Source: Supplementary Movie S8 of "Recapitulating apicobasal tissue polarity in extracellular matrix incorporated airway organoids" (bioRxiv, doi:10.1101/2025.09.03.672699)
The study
The authors build airway organoids from human bronchial epithelial cells (1,000 per organoid) mixed with microparticles of decellularized human lung airway matrix. After three weeks of differentiation the apical, ciliated surface faces outward. They test cell composition, motility and freezing.

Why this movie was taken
It belongs to a set of four (S7-10) on motility before freezing and 1, 3 and 7 days after thawing. The files have no captions; from the order, S8 is probably day 1 after thawing, but this is not certain. Several mature organoids lie free in medium in a flat-bottom well, without hydrogel. Brightfield, no fluorescent marker. Coloured lines are the computer-tracked paths of individual organoid centres, drawn cumulatively; colours only separate tracks. Imaging was at 5 frames per second; the file has 300 frames, and the printed clock runs from 00:01 to 05:00 (read as min:s), so about 1 s per frame. The bar has no printed length; the related figure uses 500 µm bars, but whether this bar matches is unsure.

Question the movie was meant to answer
Do the organoids move across the surface at this stage, and if so how and how far?

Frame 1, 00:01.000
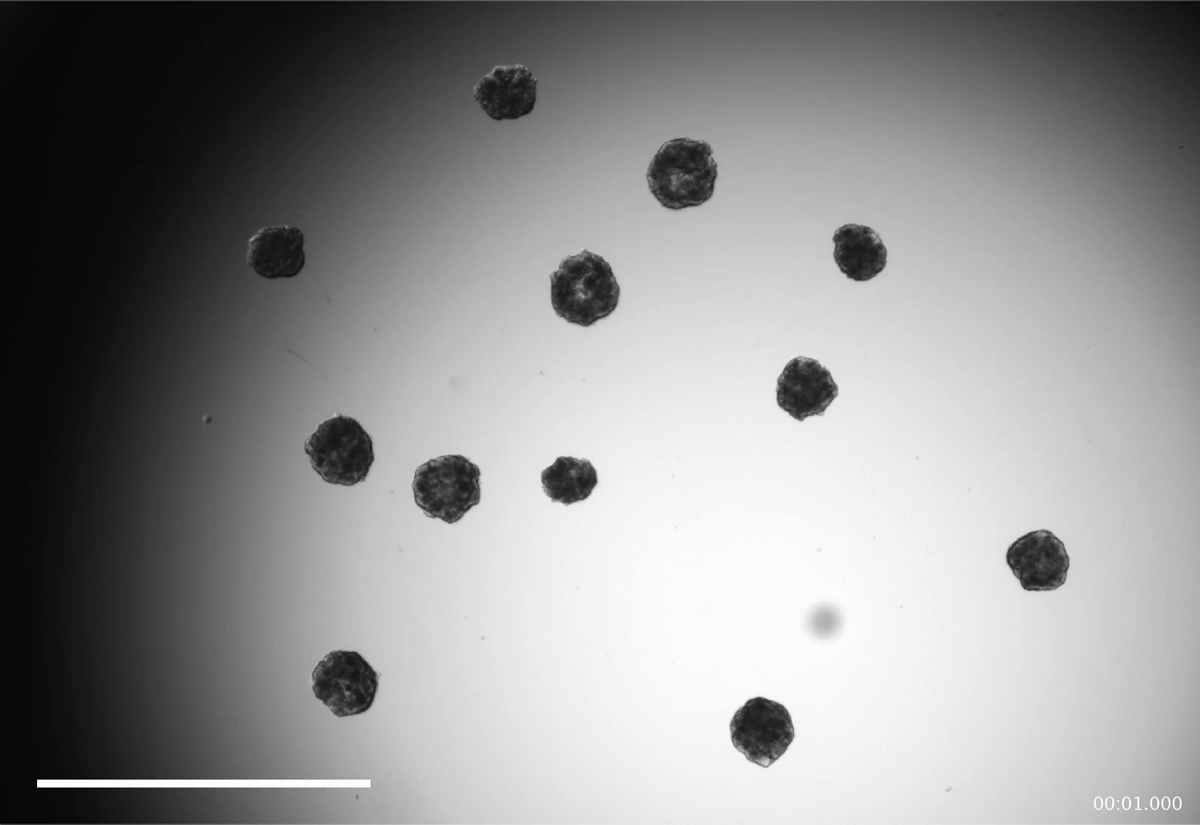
Each of these twelve bodies is a small airway epithelium turned inside out: human bronchial epithelial cells have assembled with fragments of decellularized airway matrix into a compact tissue whose apical, ciliated surface should face the medium. In the airway, multiciliated cells beat in coordinated strokes to carry mucus along a fixed wall. On a free-floating organoid the same strokes push against the medium or the well floor, so the tissue itself should move. Because each cilium contributes only a small force, net travel or spin depends on how many cells beat, how strongly, and how unevenly their stroke directions sum over the surface. Tracking the centres therefore tests ciliary function for the whole organoid, here probably one day after thawing, though spin in place could escape it.

At the start, the organoids are intact, well separated and similar but not equal in size, with scalloped rims where surface cells bulge outward. Their dense interiors fit packed cells and matrix; paler centres in two of the larger ones may be thinner regions or small cavities. Individual cilia are not resolved, and no tracks have yet been drawn, so this frame shows preserved tissue integrity but cannot say whether the cilia are beating.

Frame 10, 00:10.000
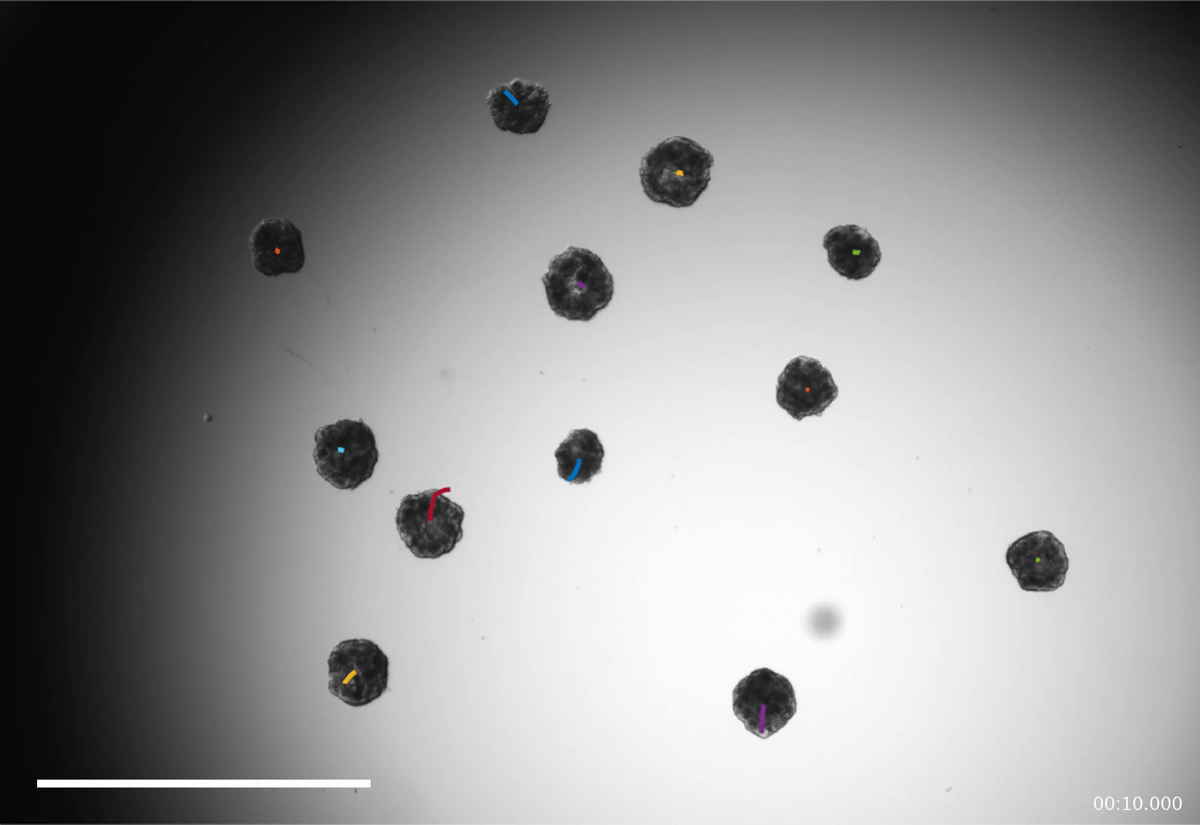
The organoids are already moving on their own, and unequally, as expected if each carries a different net ciliary thrust. The fastest covers a bit more than half its diameter in nine seconds by the clock, its path bending by nearly a right angle early on before running fairly straight. Four others, including the smallest, travel about a quarter to half a diameter. Their headings diverge and the two at the far right of the group barely shift, so a shared current or stage drift cannot explain the pattern.

The smallest organoid also turns progressively as it travels, its body rotating counterclockwise by about 55°. A curved path with body rotation fits off-centre or uneven beating, which gives torque as well as thrust. The organoid nearest the dark edge spins clockwise by nearly a right angle with almost no travel, and two of the larger ones also turn on the spot, confirming that centre tracks miss spin. The near-stationary pair shows neither: balanced strokes, fewer active cilia or contact with the floor could explain it, and these frames cannot separate those.

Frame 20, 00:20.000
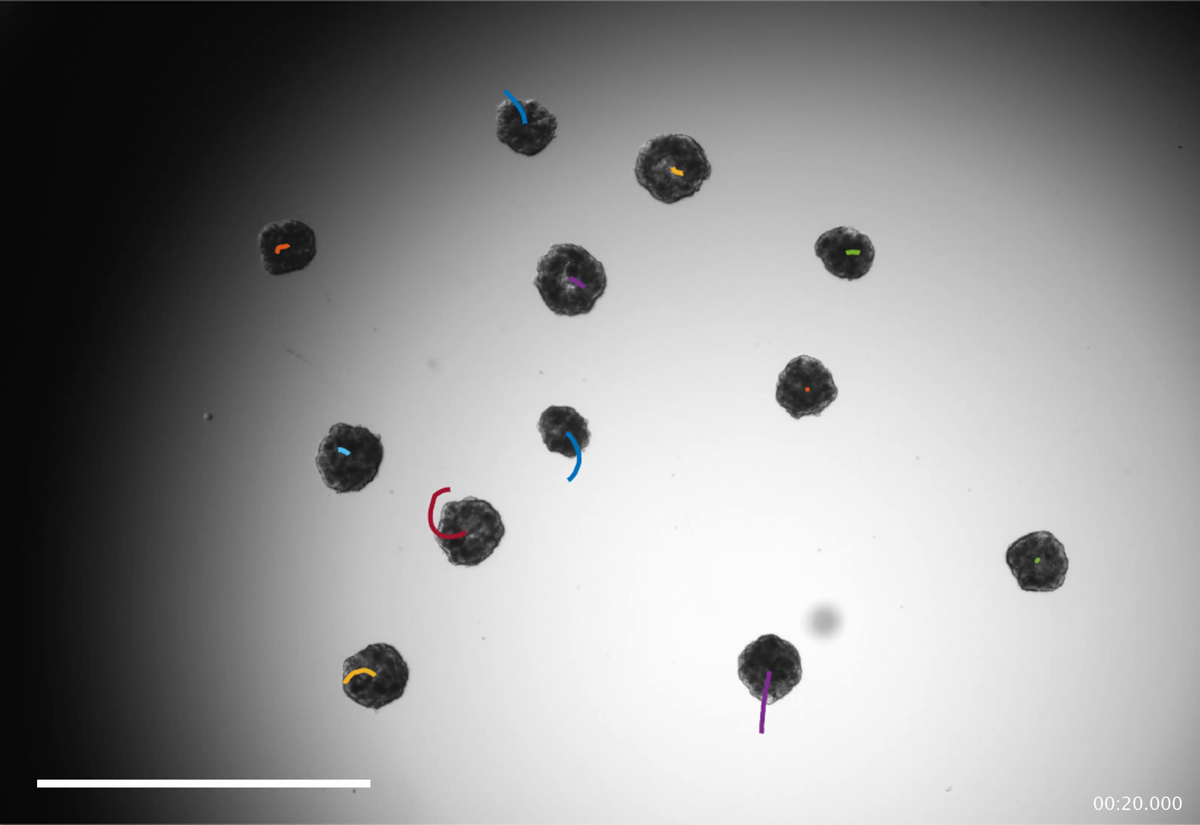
The strongest movers keep turning in the same sense, which suggests that each organoid's thrust and torque are fixed to its own body by a stable pattern of ciliary beating. The fastest has curved through a U-turn, covering roughly another two-thirds of its diameter, so the straight run noted earlier was only a short part of a loop. Its paler margin appears to stay at the rear as the heading swings, and the smallest organoid's long axis turns with its arc. A tissue dragged through the medium would have no reason to rotate with its path this way.

The fastest and smallest bend counterclockwise while two others bend clockwise, arguing against a common swirl. The organoid nearest the lower edge of the field runs almost straight without obvious rotation, probably because its strokes balance in torque but not in thrust. The organoid by the dark edge, which mostly reoriented before, now translates slightly. The two at the far right remain almost fixed, so motility is still very uneven.

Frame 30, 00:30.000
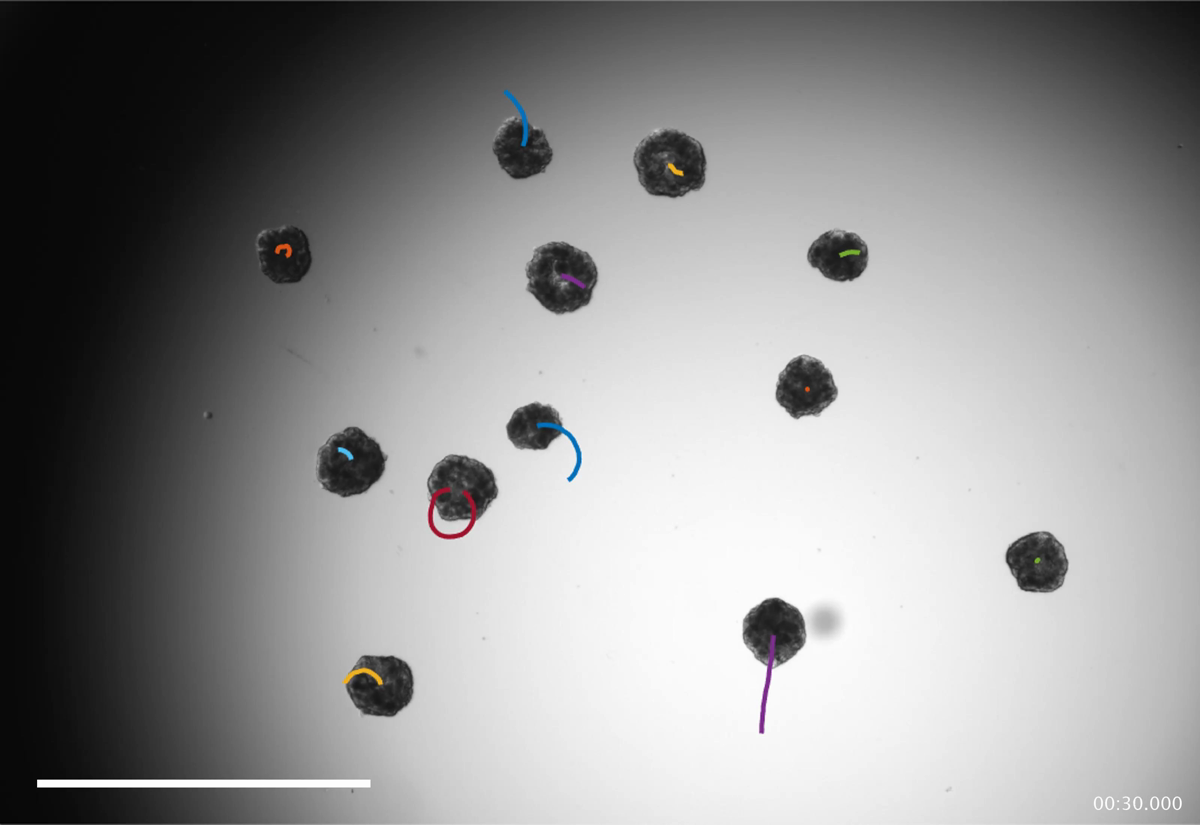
The fastest organoid has almost closed its loop. It has turned through most of a full circle in half a minute at a nearly steady pace, returning to about a quarter-diameter from its start after travelling roughly two diameters. This persistent bias fits ciliary forces that stay off-centre, probably because the arrangement of beating cells is stable over these seconds, and it means net displacement would badly underrate this tissue's ciliary work.

Its body has rotated along with its heading throughout, at about 11° per second for both, so the thrust direction is fixed to the tissue itself.

The ratio of turning to thrust seems to set each path. The smallest organoid covers about two-thirds of its diameter on a wider arc, its body rotating only about 6° per second. The one nearest the lower edge advances over half a diameter, still almost straight and with no measurable rotation, while the organoid by the dark edge rotates through a tight clockwise hook. The two at the far right remain fixed.

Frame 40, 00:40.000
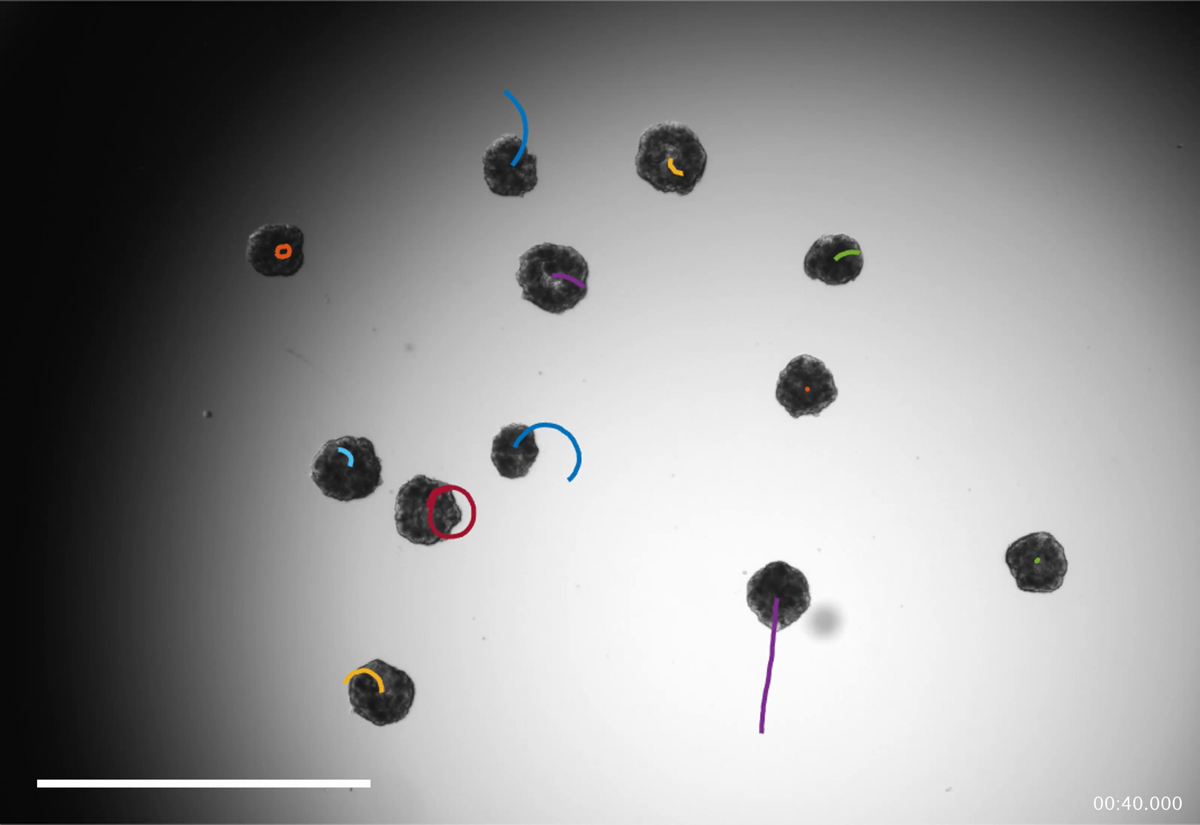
The fastest organoid has closed its loop and begun a second lap almost on top of the first, so its thrust and torque have held nearly constant for a full cycle of just over half a minute. Its narrower side keeps facing the loop's centre as the body swings nearly a third of a turn, so the tissue rotates in step with its orbit. The likeliest cause is a lasting asymmetry in where cilia beat, or in their stroke direction; drifting fluid would hardly produce so exact a repeat.

The organoid by the dark edge has also closed its loop, a clockwise one far smaller than its own body, while visibly rotating, so its beating probably yields mostly torque. The smallest continues its wider counterclockwise arc, and the one nearest the lower edge stays nearly straight. The two at the far right still show neither travel nor clear rotation.

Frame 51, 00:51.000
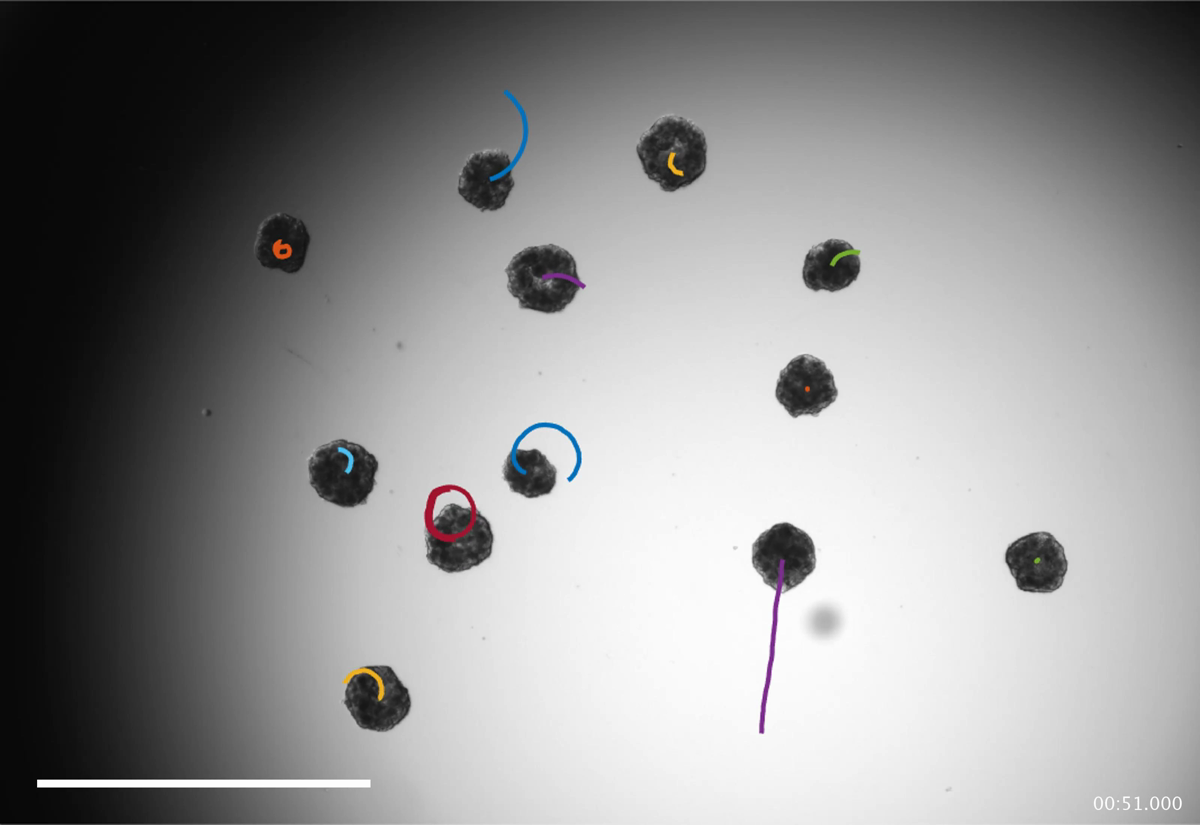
The organoids keep their own steering patterns, and how tightly each one turns now matters more than its speed for how far it gets. The one nearest the lower edge, still almost straight, gains another 0.6 diameter and lies nearly three diameters from its start. The fastest has travelled about a third farther, some 3.6 diameters, yet its second lap confines it to within about one body diameter. Their propulsive outputs thus differ only modestly, the larger difference lying in how evenly the strokes balance across the body.

The fastest covers nearly another third of a lap, its narrower side still facing the loop's centre, and the organoid by the dark edge makes a similar turn clockwise, its body turning with it. This strengthens the case for force patterns fixed to each tissue, though drag against the floor could add to the torque. The smallest has completed over four-fifths of its circle but hooks more tightly near the end, its heading turning about 95° while its body turns only about 73°. Its own rotation therefore does not account for the whole bend; flow from the fastest organoid, less than a body diameter away, may contribute. The two at the far right remain fixed.

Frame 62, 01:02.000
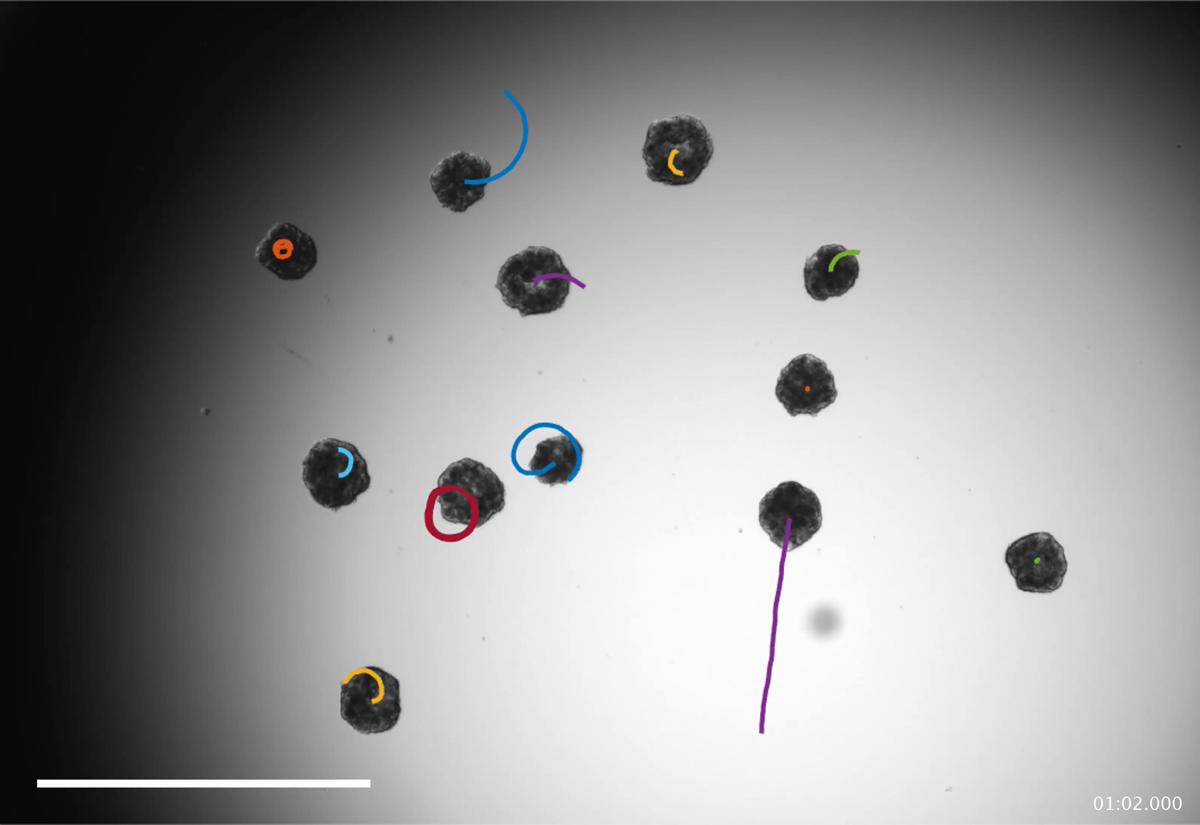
The smallest organoid is steering much as it did at first, so the hook that displaced its circle was probably a passing disturbance rather than a change in its beating. Its body rotates at about 6° per second, as in its opening arc, and its path bends at a matching rate while it covers over half its diameter, roughly 15% more slowly than before. The path cuts inside its early arc and would miss its starting point because of the hook, not because it is now turning faster. The fastest organoid comes within about half of the smallest one's diameter here, so flow between them may slow and shift it; the frames cannot prove that.

The fastest shows no such change. It covers about another third of a lap on the same loop, narrower side still inward, so any effect of their proximity is one-sided so far. Near the two fixed organoids, a slower one also turns counterclockwise with its path while barely travelling, extending the body–heading link to a weak mover. The nearly straight one gains over half a diameter, while the two at the far right remain fixed.

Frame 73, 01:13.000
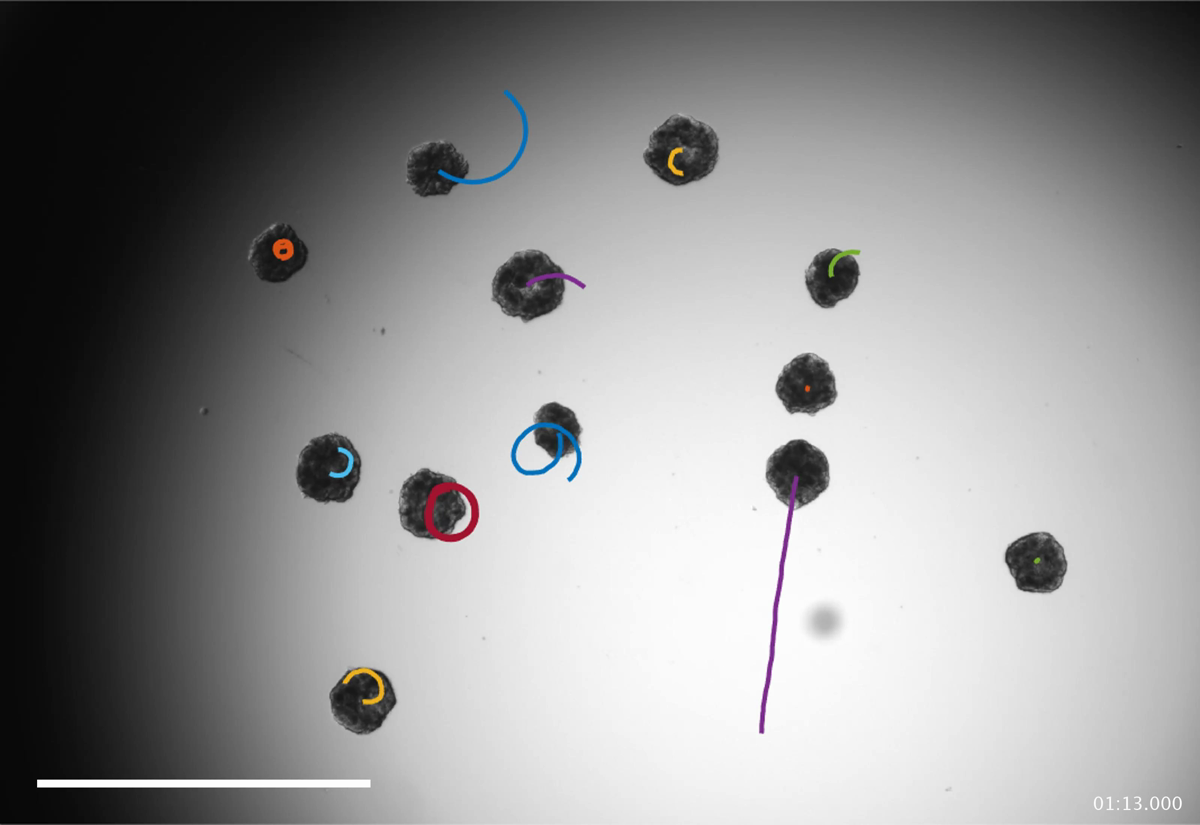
The smallest organoid keeps the same spin as its neighbour moves away, so its own ciliary torque looks steady. It travels about two-thirds of its diameter and turns by about 70°, its body rotating by the same amount, at the rate and on nearly the radius of its opening arc. The fastest organoid has meanwhile swung to the far side of its loop, more than doubling the gap between them. The new circle lies inside the first arc because its centre has shifted; a lasting change in the smallest organoid's force pattern is not needed to explain it.

The fastest adds a little over a third of a lap on the same ring, so its balance of thrust and torque still holds. The nearly straight mover advances about two-thirds of its diameter and closes to under half a diameter from one of the two fixed organoids. Neither visibly responds, so flow between them is probably weak at this distance, or the fixed tissue may be held by the floor.

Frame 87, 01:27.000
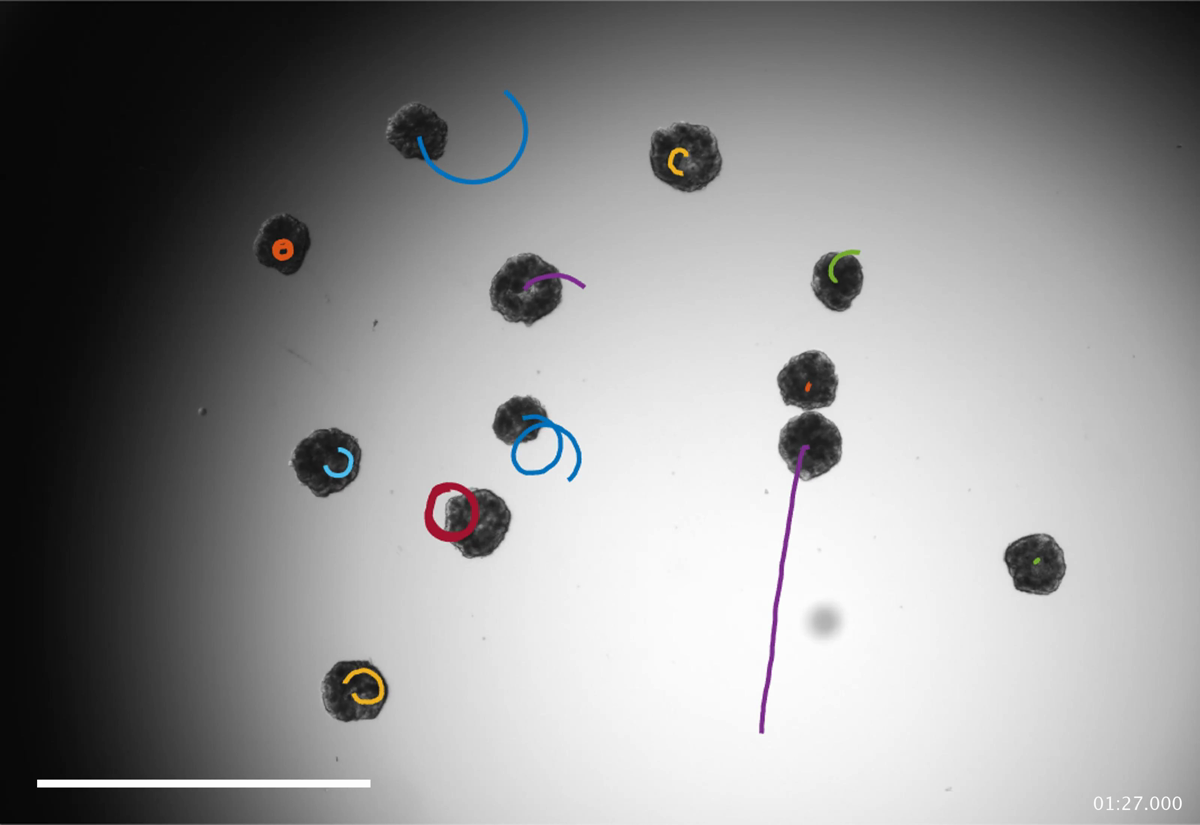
The straight mover has run into its stationary neighbour, and ciliary thrust that had carried it steadily now works against an obstacle. It closes the remaining gap to contact, or very nearly, and covers only about half its diameter in 14 s, most of it before the midpoint. It then almost stalls and its creeping path swings sideways, though its body keeps its orientation. The neighbour gives way by a small fraction of its diameter and pivots slightly clockwise, almost entirely once the rims are nearly touching, so the push probably comes from contact or fluid squeezed between them. This corrects my earlier suggestion of floor-holding: any attachment is weak enough to yield, and balanced or weak beating now explains its stillness better. Nothing suggests fusion.

The fastest organoid adds over two-fifths of a lap, its pattern unchanged. The smallest turns by about 80° while its body rotates about 100°, and it slows toward the end as the fastest swings back toward it. It passes outside its previous loop, so its circle is drifting, but its spin has not slackened; the drift may be imposed by its moving neighbour.

